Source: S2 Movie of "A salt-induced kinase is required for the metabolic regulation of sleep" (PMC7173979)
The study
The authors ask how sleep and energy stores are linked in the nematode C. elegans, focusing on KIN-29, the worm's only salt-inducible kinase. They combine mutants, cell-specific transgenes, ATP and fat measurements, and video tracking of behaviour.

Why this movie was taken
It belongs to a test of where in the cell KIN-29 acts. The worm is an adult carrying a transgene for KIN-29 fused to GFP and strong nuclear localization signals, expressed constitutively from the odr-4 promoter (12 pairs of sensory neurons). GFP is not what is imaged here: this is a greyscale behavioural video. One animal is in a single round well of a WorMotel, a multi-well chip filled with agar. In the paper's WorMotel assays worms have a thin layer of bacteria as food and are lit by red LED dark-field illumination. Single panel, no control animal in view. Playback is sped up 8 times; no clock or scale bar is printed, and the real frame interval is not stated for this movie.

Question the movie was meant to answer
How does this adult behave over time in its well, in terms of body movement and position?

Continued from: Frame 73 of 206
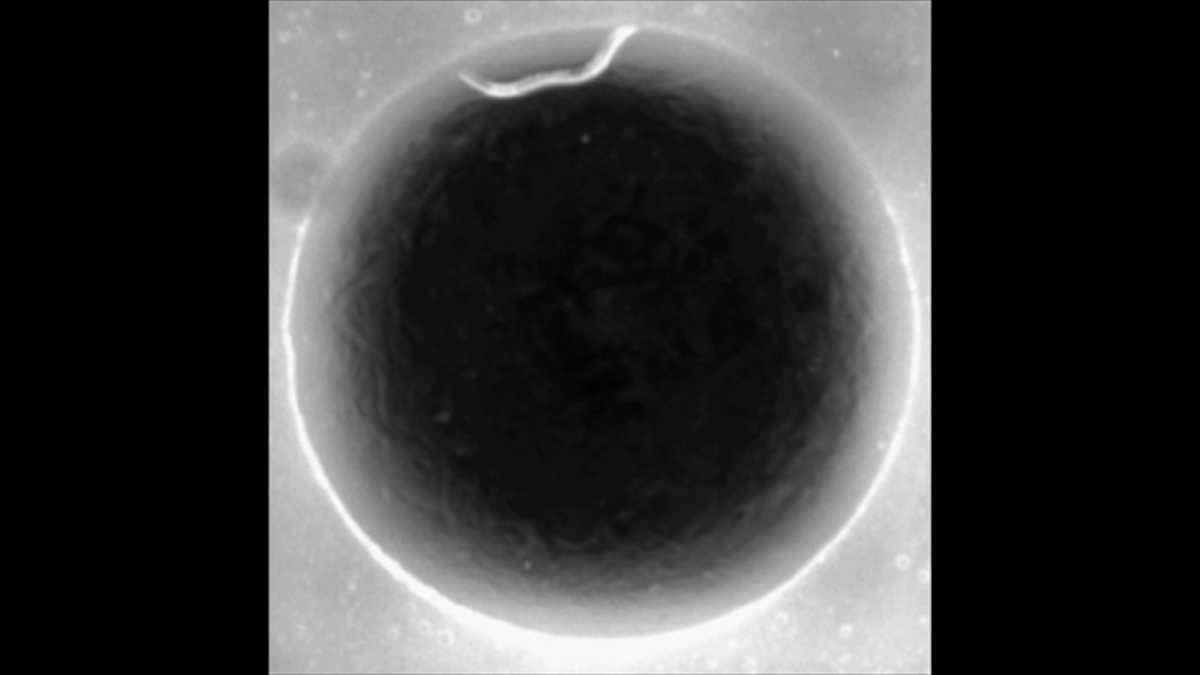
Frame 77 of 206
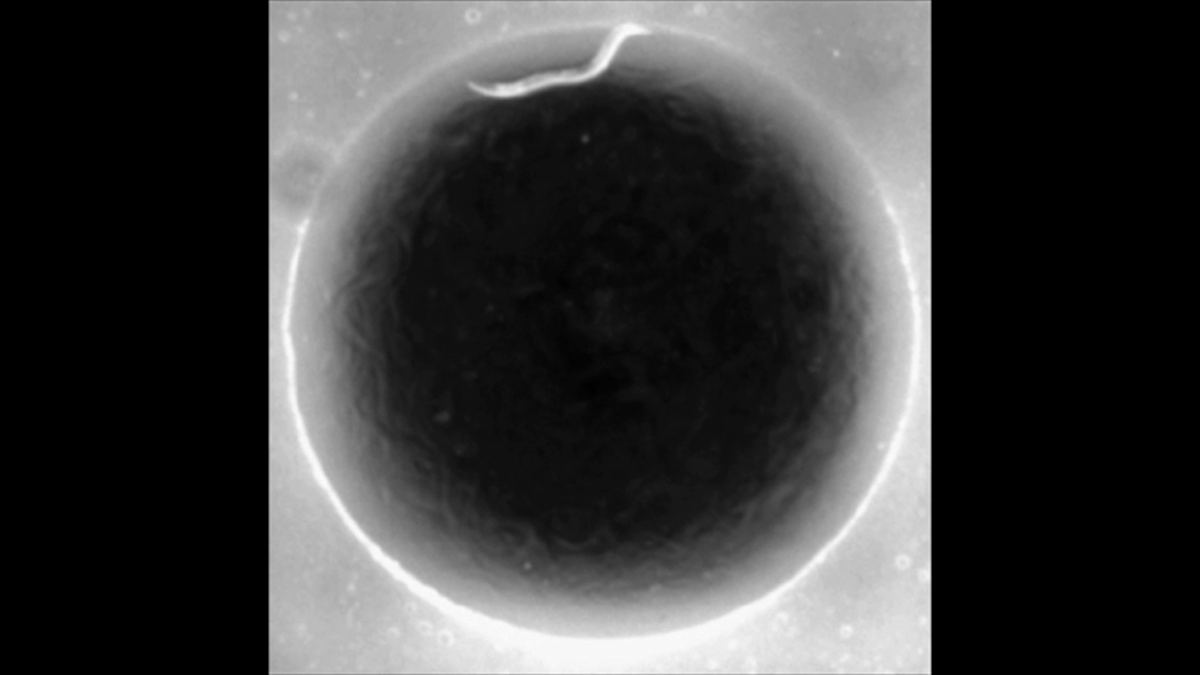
The worm's motor circuit switches direction again and backs the animal up toward the rim. The trunk slides along its own axis by about 3% of body length, and both ends move by about 5%. The tail advances along the rim, while the head is drawn in behind the body and opens its bend a little. The middle bend stays fixed as the body slips through it, as in the other slides.

The command interneurons for backward movement have probably taken over from the weak forward drive, giving a short reversal. Brief reversals are an ordinary part of awake movement, and RIS-lacking worms in lethargus also rock back and forth with almost no net travel [PMC7252393], so this pattern is not specific to one state.

With so little net travel, the animal may be dwelling awake or stirring between quiescent periods.

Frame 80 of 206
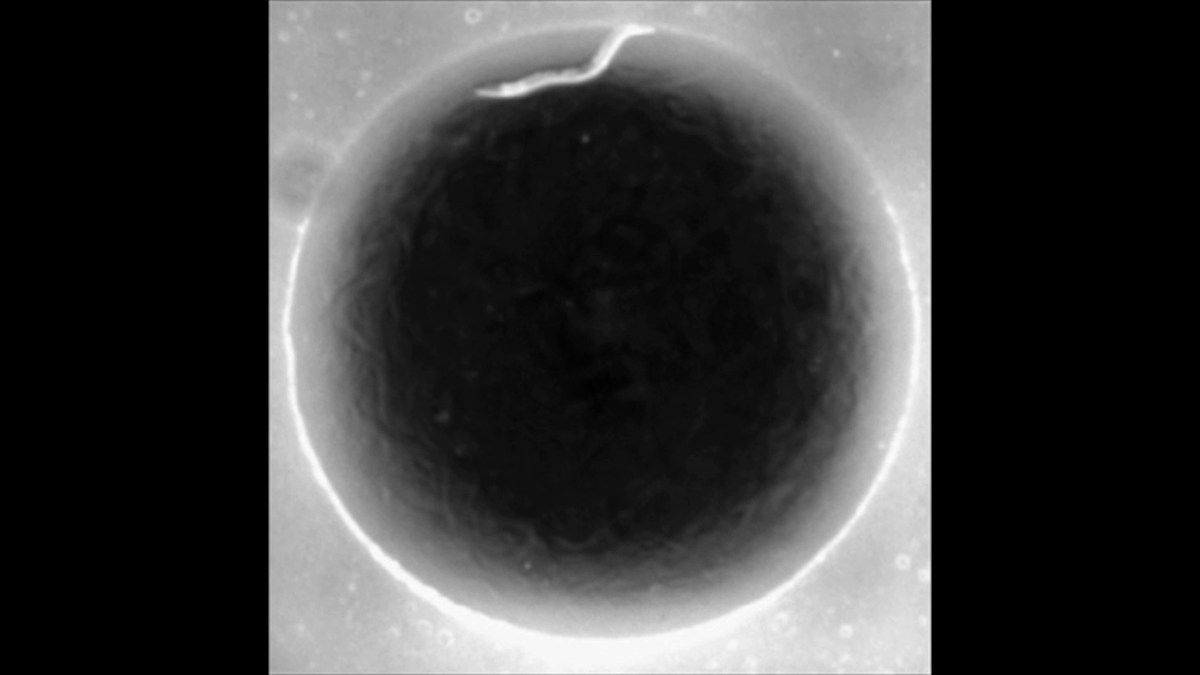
The worm makes another small backward slide toward the rim. The trunk moves by about 2% of body length, and the tail reaches about 3% further along the rim, so the reversal has lasted through two camera images.

The head meanwhile loses its bend toward the wall and comes almost into line with the body. Muscles on its wall-facing side have probably relaxed, perhaps with contraction opposite. Uncurling the head while backing up shows that head posture and body drive are being controlled partly separately: the body follows the backward command while the head swings through its own range.

A short reversal of this kind would fit halting awake movement or stirring between quiescent periods.

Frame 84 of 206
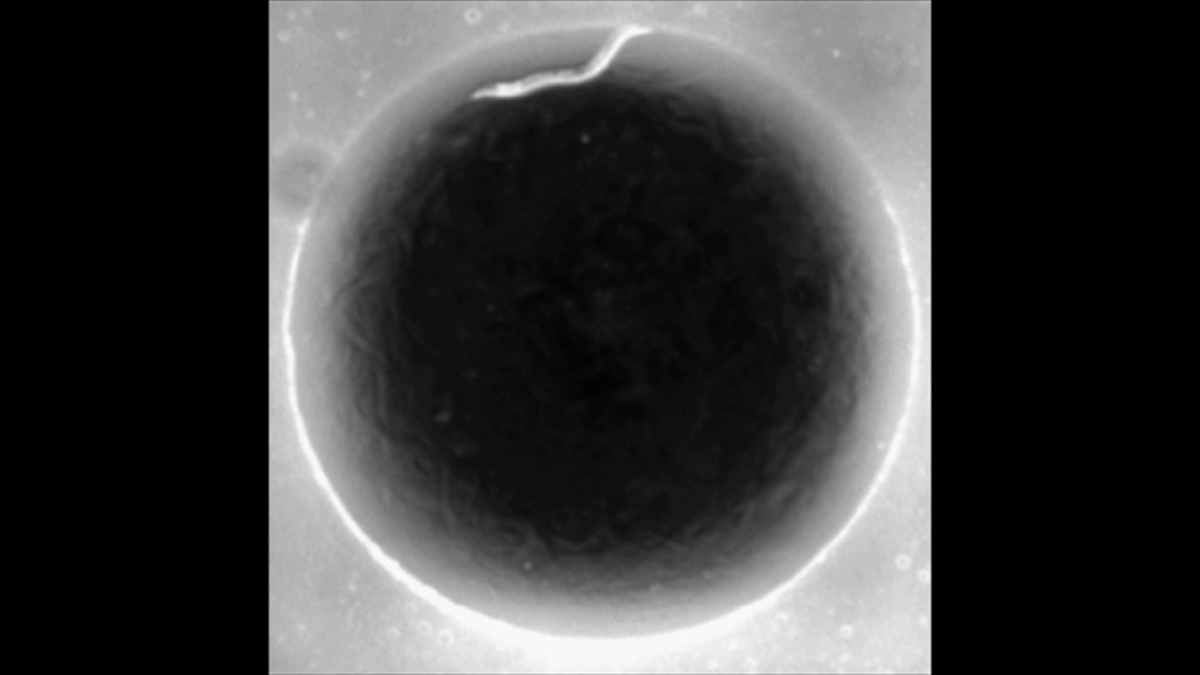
The worm's motor circuit switches back to forward drive with one small push. The animal slides toward its head by roughly 2 to 3% of body length, largely undoing the previous nudge. The tail is drawn back slightly and the middle bend stays put. The backward drive has therefore not been sustained.

The head bends away from the wall as it advances, carrying its earlier straightening to the opposite side. Muscles on its well-facing side have probably shortened while those facing the wall relaxed. The head has now swung through both sides, the side-to-side searching that was missing while it curled only toward the wall. The dim head ahead of a brighter body is probably the pharynx region in front of the light-scattering intestine.

Small forward and backward shifts with a searching head suit awake dwelling or a roused interlude more than deep quiescence at this moment.

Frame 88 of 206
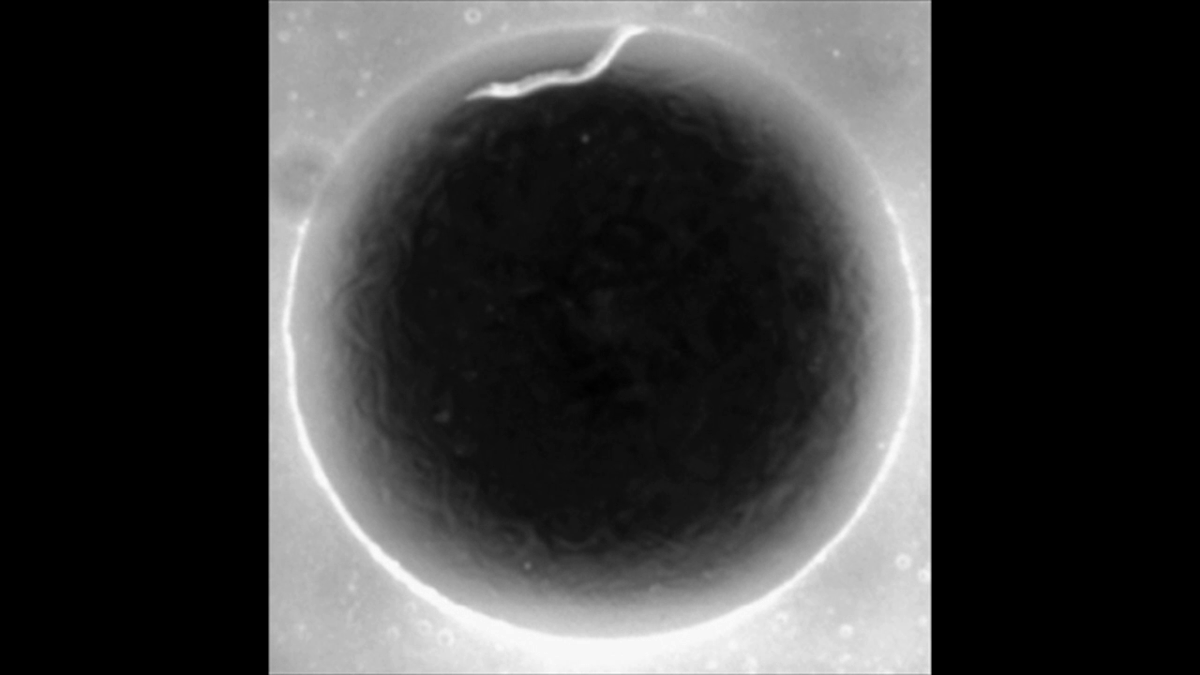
The worm's motor circuit keeps driving the body forward, adding a second small slide of about 2% of body length. The tail is drawn in slightly along the body's path, and the head stays bent away from the wall. Just behind it the body curves the opposite way, so dorsal and ventral muscles are probably contracting in adjacent segments, as in weak crawling.

The edge between the dim head and the brighter body moves with the animal, so it is anatomical. The dim part is about a seventh of body length, which suits a pharynx ahead of the intestine.

Every camera image since the animal first stirred has shown some movement of head or body. Slow, nearly continuous shuttling fits an awake or roused animal better than quiescence here.

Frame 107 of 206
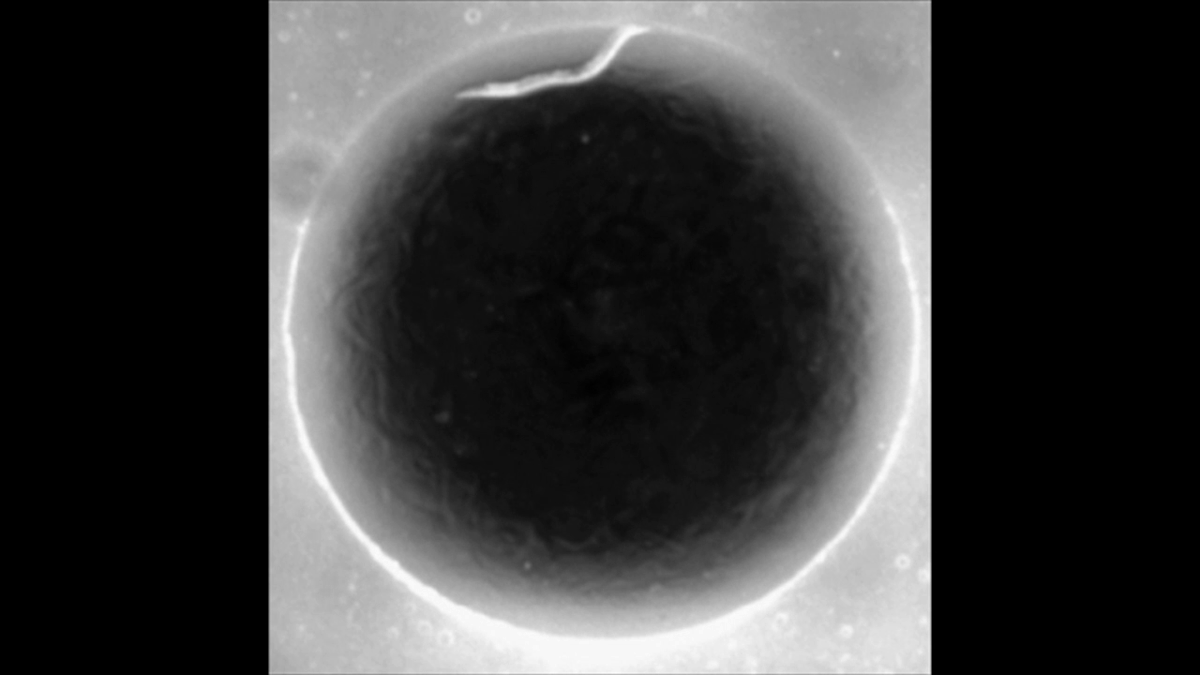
The worm's locomotor drive fades, but its head keeps moving. The trunk slides by less than 1% of body length and the tail end barely moves. The head reaches forward by about 4% and loses most of its bend away from the wall. It does so with small side-to-side swings that continue to the end of the interval. The head's muscles are therefore still being driven on alternate sides, while the body-wall muscles behind no longer receive enough drive to crawl.

The opposite bend left in the trunk by the last forward pushes is also flattening slowly, to about two thirds of its depth. No slide carries it away, so the muscles that held it are probably relaxing in place.

The nearly continuous shuttling of the last note has thus given way to a still body with a searching head. In adult worms entering sleep in microfluidic chambers, slowing and pausing are followed by a relaxed, straightened posture [PMC7939084], so this could be a drift toward quiescence. A worm dwelling awake also keeps its body still and moves its head. Neither can be tied to nuclear KIN-29 without a control.

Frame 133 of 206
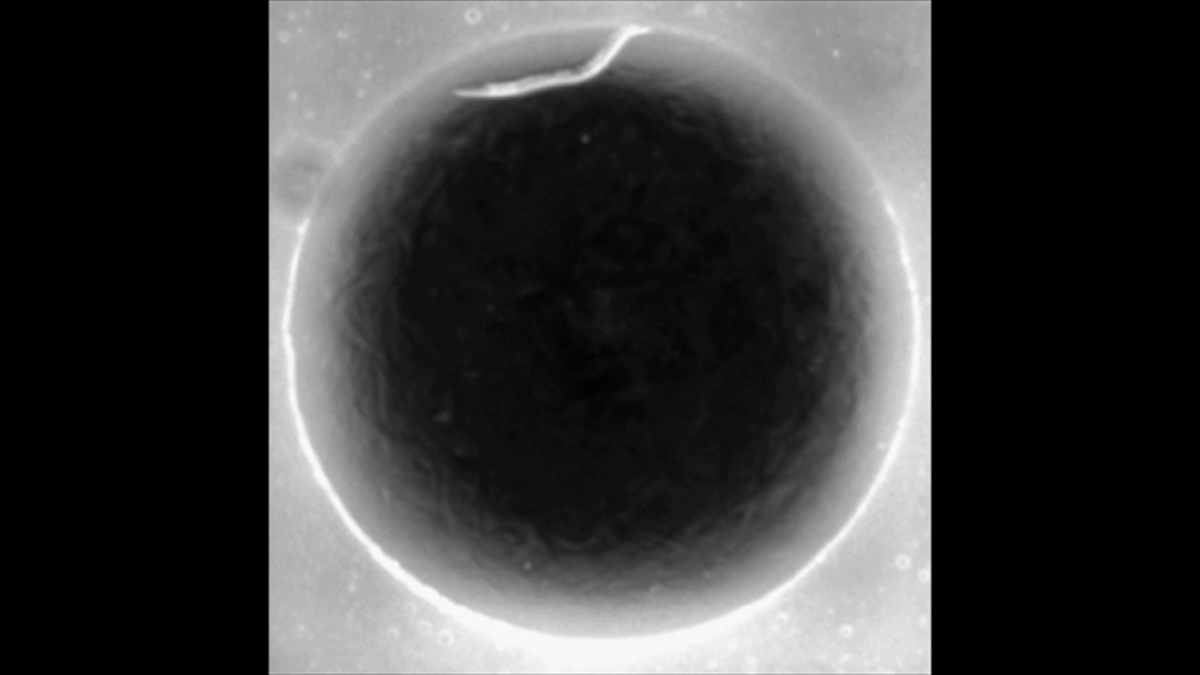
The worm's locomotor drive is now off, and the head has stopped as well. The head drifts toward the wall by about 2% of body length early on, then holds still for the rest of the interval, so the side-to-side swings have ended with it lying nearly straight. The trunk and the middle bend stay put, and the animal has entered its longest quiet stretch since the opening bout.

The remaining bend in the trunk keeps flattening, to about half its depth at the start of the interval. It decays smoothly without any slide, which looks like muscle losing tone and not like a new contraction.

Body first, then head, then residual posture: this order fits a roused animal sinking back into quiescence, and a straight head with a relaxed body is typical of adult sleep in other work [PMC7939084]. The earlier shifts show that this worm can resume moving. An awake pause remains possible, because feeding and responsiveness are not visible here.

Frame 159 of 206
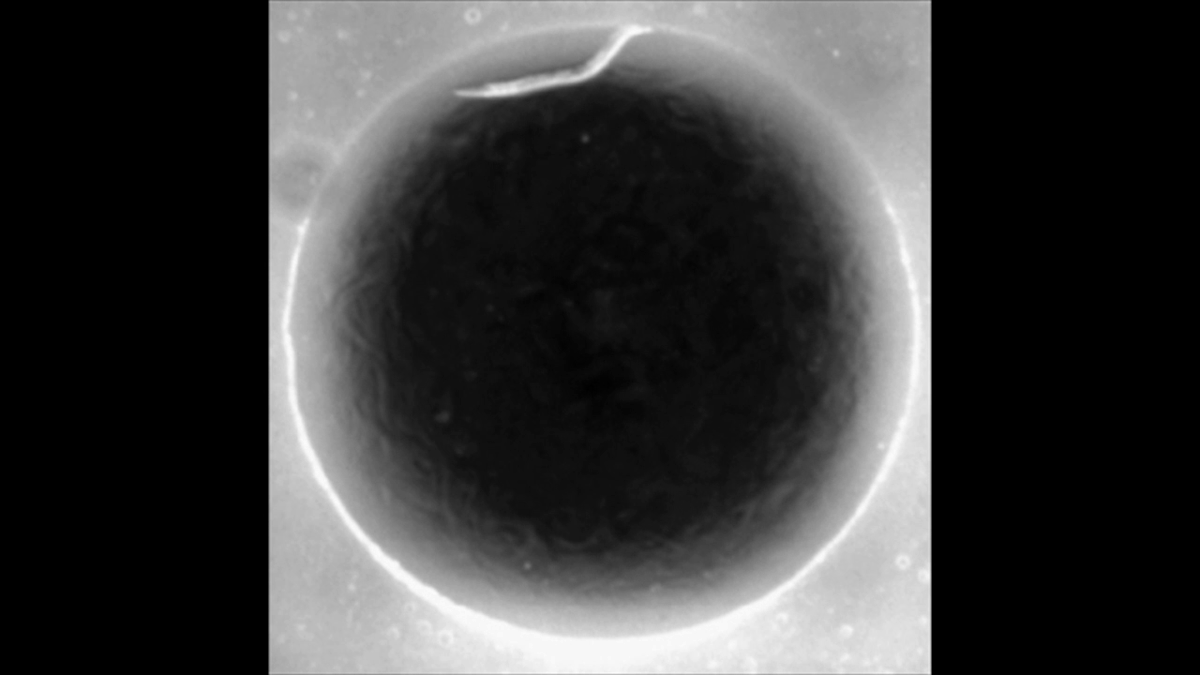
The worm's locomotor system stays at rest. The head and middle bend hold their places and the tail shows no slide, so even the head drift that ended the last active phase has stopped. The one change is a slow one: the last of the bend in the trunk fades, leaving the body almost as straight as in the opening still bout, and the bright intestine behind the head looks slightly more drawn out. The body-wall muscles are probably finishing their relaxation.

This stillness already outlasts the opening bout. The absence of head movement favours quiescence more than the earlier pauses did: the study's awake wild-type worm, even while staying in one place, moves its head in nearly every camera image. It would also fit sleep-promoting neurons suppressing motor drive.

Real time is the main limit. If the file plays at 30 frames per second, the camera took one image per second and this interval lasts only about 7 seconds. An awake pause remains possible, and an effect of nuclear KIN-29 is unproven.

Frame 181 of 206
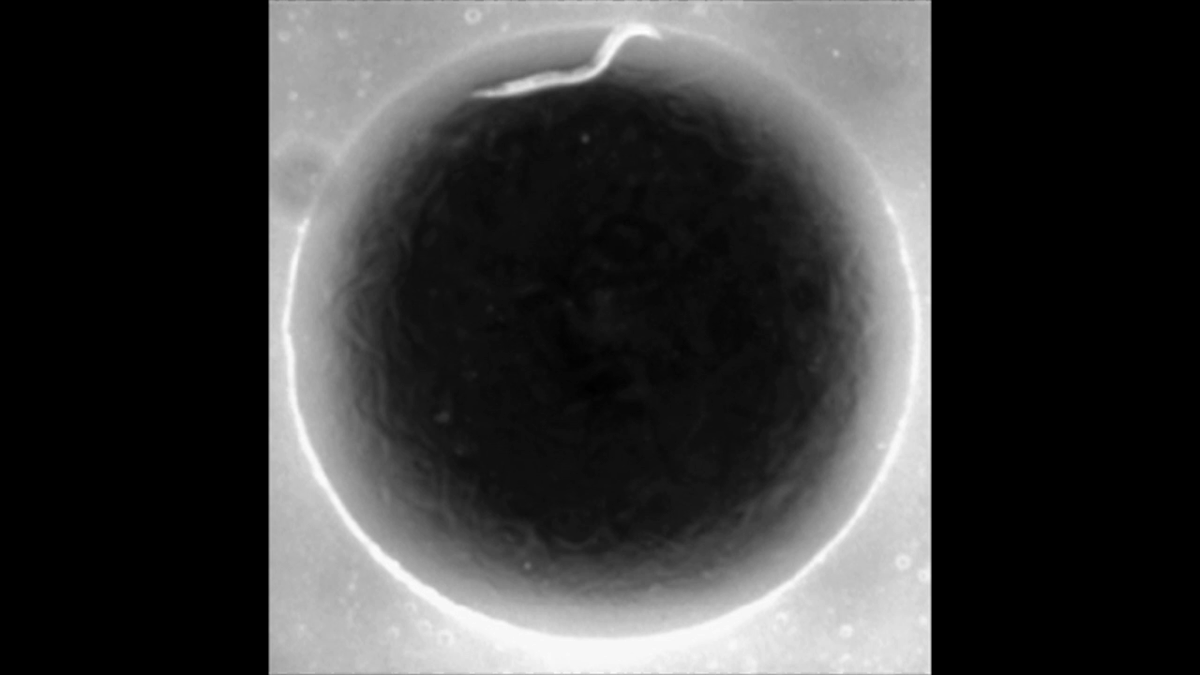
The worm's motor circuit restarts, ending the long quiet stretch. The posture holds until the last step, when the animal slides toward the rim by about 8% of its length. The tail pushes along the rim and hooks back toward the well, and the head is drawn in behind, still straight. The middle bend stays nearly fixed to the agar, so dorsal and ventral muscles are probably shifting that bend along the body as it slips through, as in the earlier slides.

The opening still bout ended in much the same way, with a slide of similar size toward the rim. With the head at the dim tip, both exits are probably short reversals, so the backward command may be the first to recover. In adults waking from sleep in microfluidic chambers, forward movement is the usual exit and reversal an occasional one [PMC7939084]; a head facing the well wall could favour backing away here.

The restart with no visible stimulus shows that this stillness is reversible, as sleep requires. An awake pause would end the same way, because responsiveness was not tested, so a role for nuclear KIN-29 remains unproven.

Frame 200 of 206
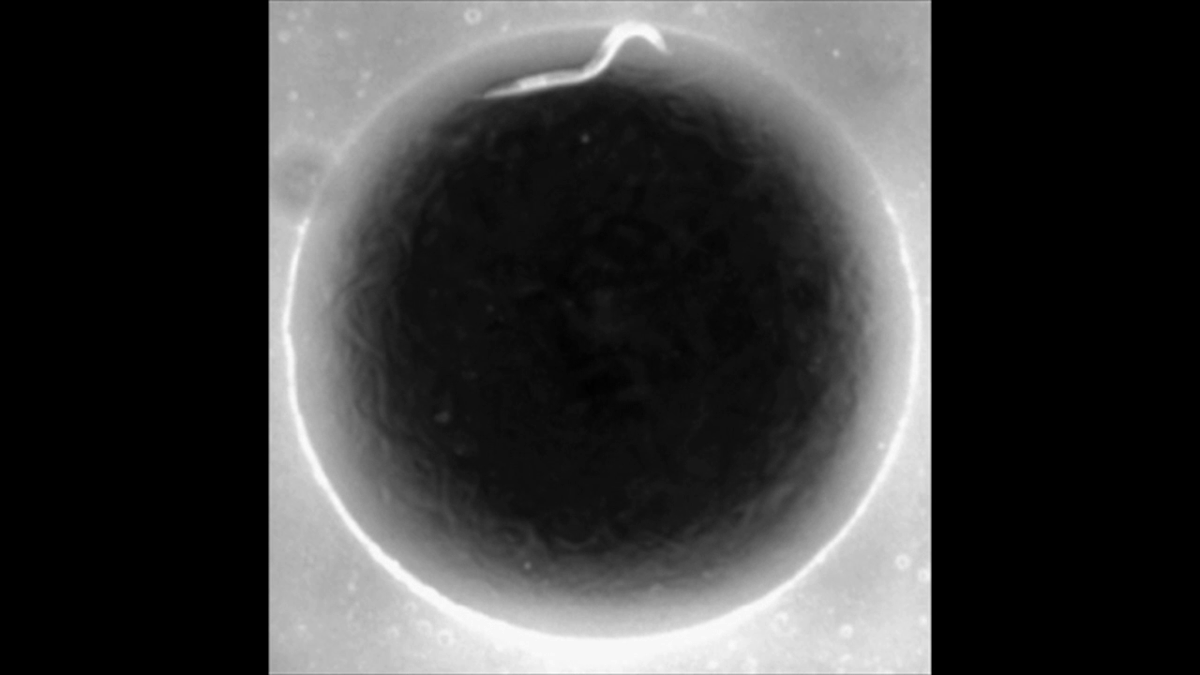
The worm's motor circuit stays roused after the restart, but works in weak steps rather than building into a crawl. The animal first backs up by another 2% or so. The head then flexes briefly toward the wall and straightens while the body stays still, a local contraction and relaxation that does not spread. After two further camera images with no movement, the body slides toward the rim again, bringing the shift for the interval to about 6% of its length. The tail hooks more deeply back into the well, and the head follows behind the stationary middle bend. Muscles on the well-facing side of the tail have probably shortened.

The backward drive has therefore returned after a pause without any forward push between, unlike the earlier shuttling. The head flick shows that the head is active again too, but far less than during the middle of the movie.

The animal has shuttled within a fraction of a body length throughout, along one piece of wall. That fits quiescence broken by stirring, or awake dwelling, and does not isolate nuclear KIN-29's effect.

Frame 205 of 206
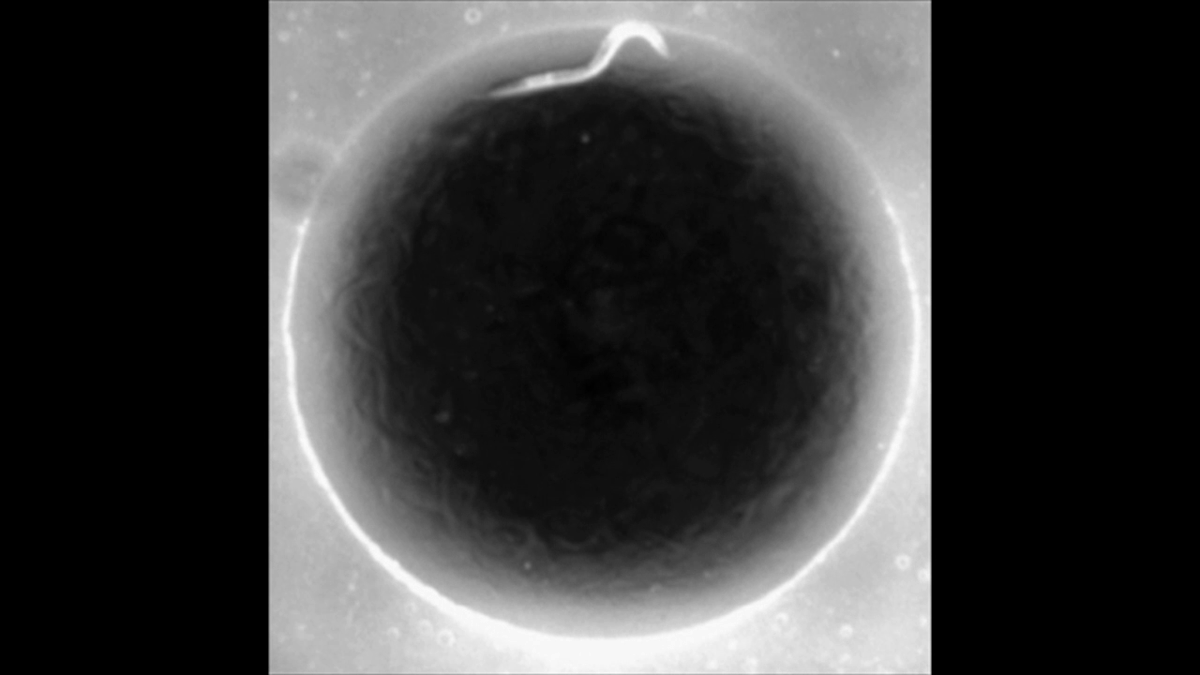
The worm's motor circuit keeps driving the body backward, with one more small slide of about 3% of body length toward the rim. The tail reaches further down its hook into the well, while the head and the edge between its dim and bright parts are drawn in together. The middle bend stays fixed to the agar. The head shows no separate flexing, so it is trailing the body here.

The worm has now backed up by about 16% of its length since the long quiet stretch, with no forward push between. That is its longest movement in one direction, though still too slow and small for a crawling run.

The movie therefore ends with the animal mobile but still at the same piece of wall. Long stillness with reversible stirring fits the idea that nuclear KIN-29 promotes sleep, but a quiet awake state is not excluded by one animal without a test of responsiveness.

